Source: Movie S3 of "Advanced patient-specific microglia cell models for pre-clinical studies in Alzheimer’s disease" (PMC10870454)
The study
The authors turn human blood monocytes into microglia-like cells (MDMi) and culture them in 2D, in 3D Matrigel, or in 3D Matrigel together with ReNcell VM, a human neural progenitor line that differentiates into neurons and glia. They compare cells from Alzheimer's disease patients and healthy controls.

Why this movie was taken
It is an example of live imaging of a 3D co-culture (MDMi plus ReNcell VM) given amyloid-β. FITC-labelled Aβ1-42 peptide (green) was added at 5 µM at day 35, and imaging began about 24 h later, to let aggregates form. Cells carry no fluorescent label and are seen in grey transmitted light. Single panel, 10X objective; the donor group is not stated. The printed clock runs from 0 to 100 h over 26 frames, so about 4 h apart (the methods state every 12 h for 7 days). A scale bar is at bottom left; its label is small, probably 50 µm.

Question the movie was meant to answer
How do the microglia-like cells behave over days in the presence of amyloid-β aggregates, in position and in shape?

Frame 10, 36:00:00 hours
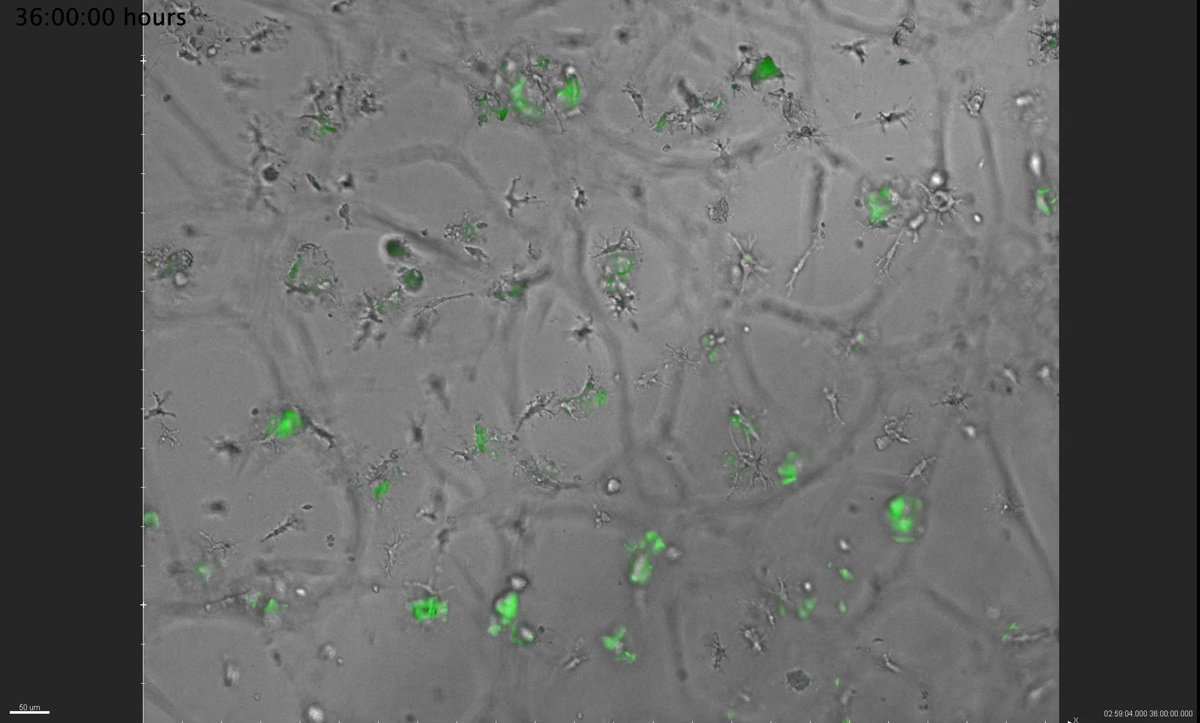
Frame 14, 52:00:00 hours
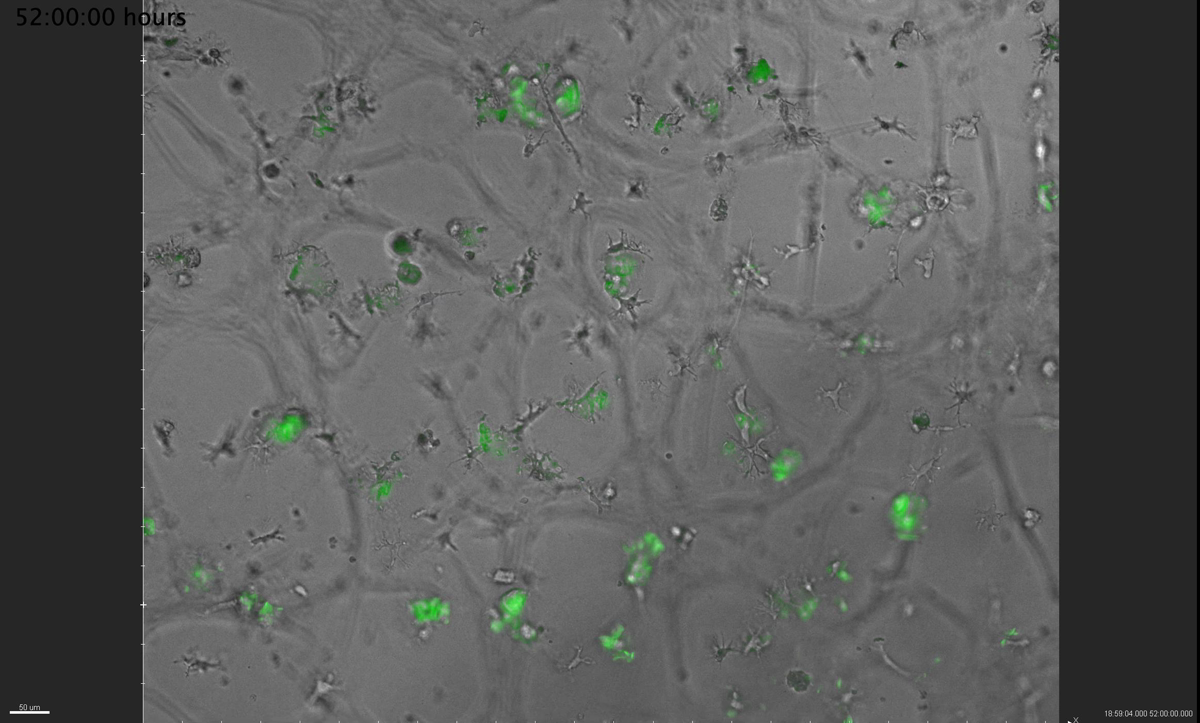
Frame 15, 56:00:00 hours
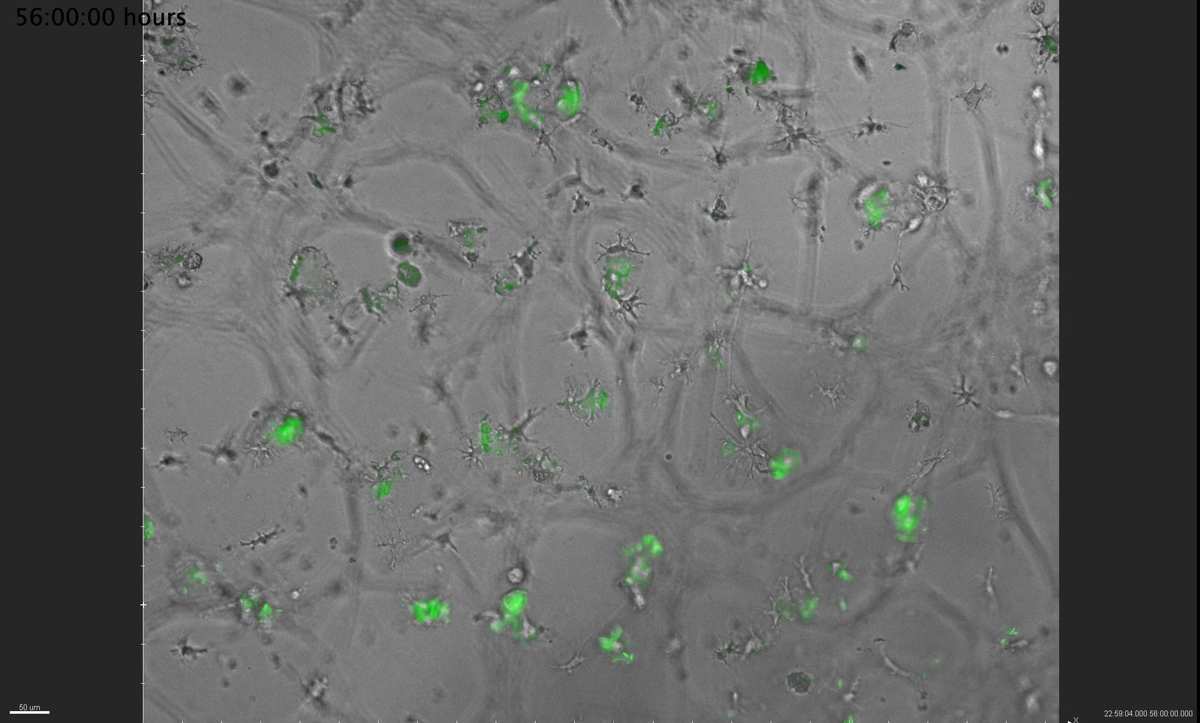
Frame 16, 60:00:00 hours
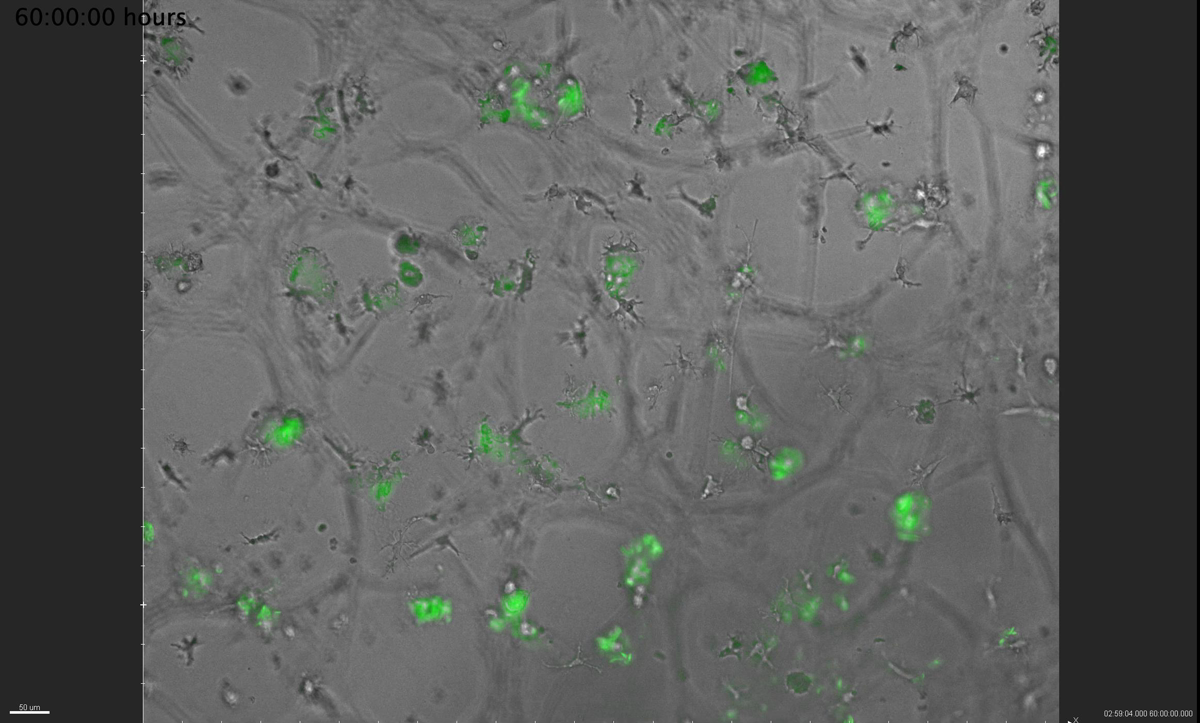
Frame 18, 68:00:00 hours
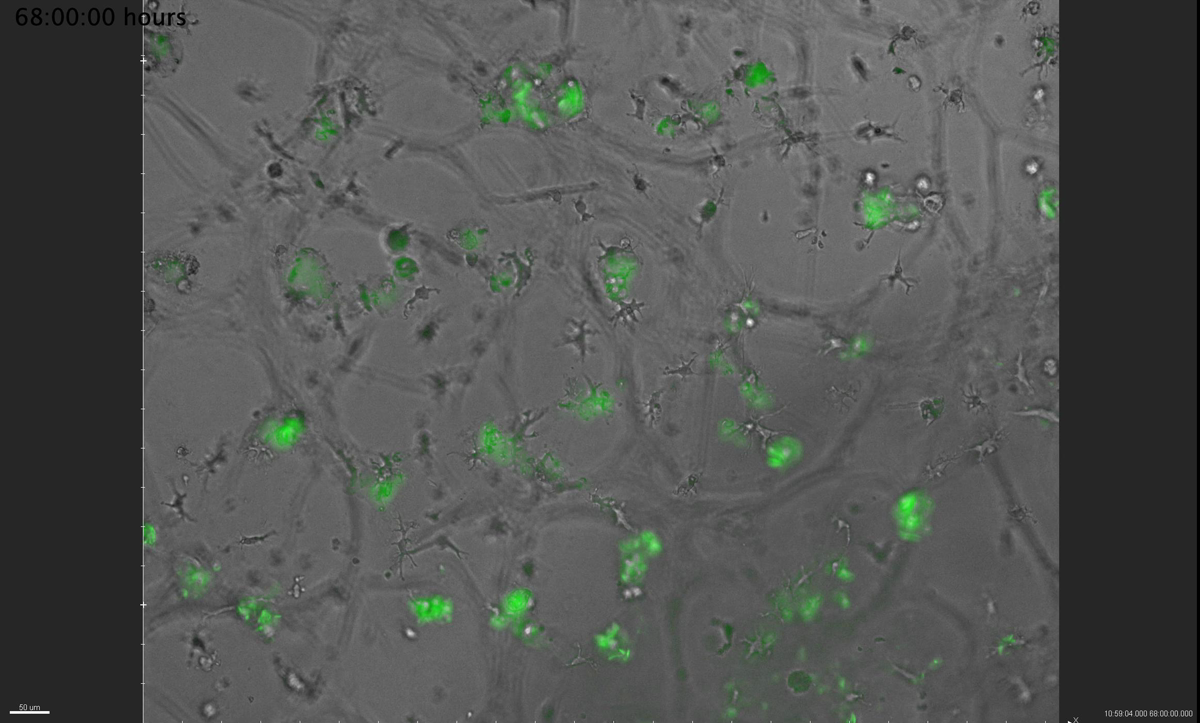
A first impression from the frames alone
The foamy body closes on its stellate neighbour over about 60 h, while the neighbour itself barely leads. Seen: the body can be followed almost frame by frame. From 36 to 96 h it moves persistently toward the neighbour, roughly 100 µm or more if the scale bar is 50 µm. The neighbour shifts much less and in the same direction, away from the body, so the gap falls from about 80 µm to contact. The notes treat the touches as separate events and mention the approach only at the end. Inference: the approach is mostly the FITC-positive body's own motion, through rounded, foamy and branched phases. This favours a living, crawling cell over a corpse being hauled in, although a thin process pulling it is possible. Persistent directed travel toward another cell rather than toward Aβ would be an unusual target choice.

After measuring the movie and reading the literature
Foamy cell body travels to a branched neighbour
In one pair of cells in one movie, a swollen, foamy body travels about 0.1 mm over 60 hours until it touches a branched microglia-like cell, mostly by its own displacement and not by drift of the gel, but whether it seeks that cell, meets it by chance or is pulled was not tested.

What could not be tested comes first. There is one pair, one event and one live movie. No death dye, membrane label, chemokine block or no-amyloid control exists, and my attempts to count approaches among other pairs failed. Motive and mechanism are open.

What is seen is solid. A foamy body right of centre can be followed in all 26 frames, and its gap to a stellate neighbour falls from 88 µm at 36 h to 17 µm at 96 h. The local gel drifts rightward, by 14-29 µm judged from two specks and the deposit. After subtracting this, the body has moved 94 µm (87-103 when the marking is perturbed) and the neighbour 24 µm, away from it. The first reader's statement that the body closes the gap is right; about half of the neighbour's apparent shift is drift.

Several measurements limit the story. The start frame is the widest gap; it was 71 µm at 0 h and 58 at 12 h. Before 36 h the body moved in an unrelated direction, 4 of 9 steps toward the neighbour, against 12 of 15 afterwards. It nearly stalled just after the apparent process touches and went fastest in the last 12 h, when it was a smooth sphere without visible processes. Amoeboid crawling and being pulled both fit that stage. It is FITC-positive only in mid-approach.

Is the travel directed? A randomly rotated path reaches this neighbour 6% of the time and either of two cells 28%; a reshuffled correlated walk gives 0.3% and 20%, and over the whole movie 4.9% and 8.0%. The answer depends on the null and on a pair picked after viewing. Against plain wandering, the body moved farther than 10 of 10 usable comparators, a sample biased to slow cells, and its 2.4 µm/h exceeds every donor mean in Fig. 3N, although the paper sampled three times more coarsely.

The paper reports migration, speed and clustering around amyloid, and rounding at deposits; I found nothing on one cell approaching another. The nearest opened work shows aggregate-loaded microglia contacting and unloading into neighbours, including MDMi, with little exchange of amyloid-β; amyloid-carrying microglia also migrate in mouse brain.

My reading: a motile cell that ends beside a neighbour, chance being somewhat more likely than attraction or hauling. Minute-scale imaging with a death dye, and many pairs, would decide.

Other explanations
1. Attraction to the neighbour (about 20%). For: 12 of 15 steps, low correlated-walk probability for this particular neighbour, apparent process touches in 3 of 15 frames (52, 60, 64 h; by eye, not blind). Against: n = 1, post hoc choice, near-stall just after those touches, 6% under rotation, 4 of 9 steps before 36 h.
2. A dying or dead body hauled by the neighbour or by a cell on its surface (about 22%). For: smooth sphere without visible processes at 84-92 h, in its fastest phase; neighbour's processes reach or overlap it at 60-64 and 96-100 h. Against: processes at 72-76 h trail away from the neighbour, no lasting bridge is seen, and the neighbour retreats 24 µm. Amoeboid crawling also fits a processless sphere, so the first reader's preference for a living crawler is not established.
3. Gel drift alone (under 3%): 94 of 113 µm remains after correction. Drift plus strand guidance as a main cause (about 3%): the corrected track crosses open gel but ends near a strand junction.
4. Different objects joined into one track (under 3%): steps 1.4-16.4 px.

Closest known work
Nearest: PMC8527836 (opened, passages): aggregate-loaded microglia contact naive neighbours and pass on α-synuclein, also in human MDMi; Aβ exchange was much lower. Same: loaded cell and neighbour making process contacts. Differs: transfer over about an hour, not a 60 h cell-body approach. Left as new: only one slow approach of a foamy, transiently Aβ-positive body to a neighbour in 3D human culture, with no transfer shown.
PMC8737330 (opened, passages): Aβ-containing mouse microglia migrate and carry Aβ; target is a lesion or healthy tissue, not another microglia.
PMC2878297 (opened, passages): time-lapse of BV-2 cells moving to Aβ aggregates with a long tail, slower when interacting with other cells; 2D, target is Aβ.
PMC10870454 (source, opened): MDMi motility near Aβ.
PMC9035892, PMC6221100 (openings only): macrophage/osteoclast fusion; leads, not tests.

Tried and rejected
Automatic field-wide linking to count how often other pairs close by 40 µm failed: 6 of 40 tracks survived and the body was not recovered.
Mean-shift comparators: 10 usable for displacement only; others jumped to another object or merged (E and F ended on the same object, V on U, the lower cell was lost), so pair approaches could not be counted.
Other foamy FITC-bearing bodies at upper left stay in place beside their neighbours at 32-100 h (by eye).
Strand guidance along the path: not supported. Whole-field drift as full cause: rejected.
Aβ transfer to the neighbour: not supported; its green excess was at most 1.3 grey levels after 36 h and as high as 2.1 at the start.
My first draft called the body's speed near the donor means; it is above all of them, and I have corrected this.

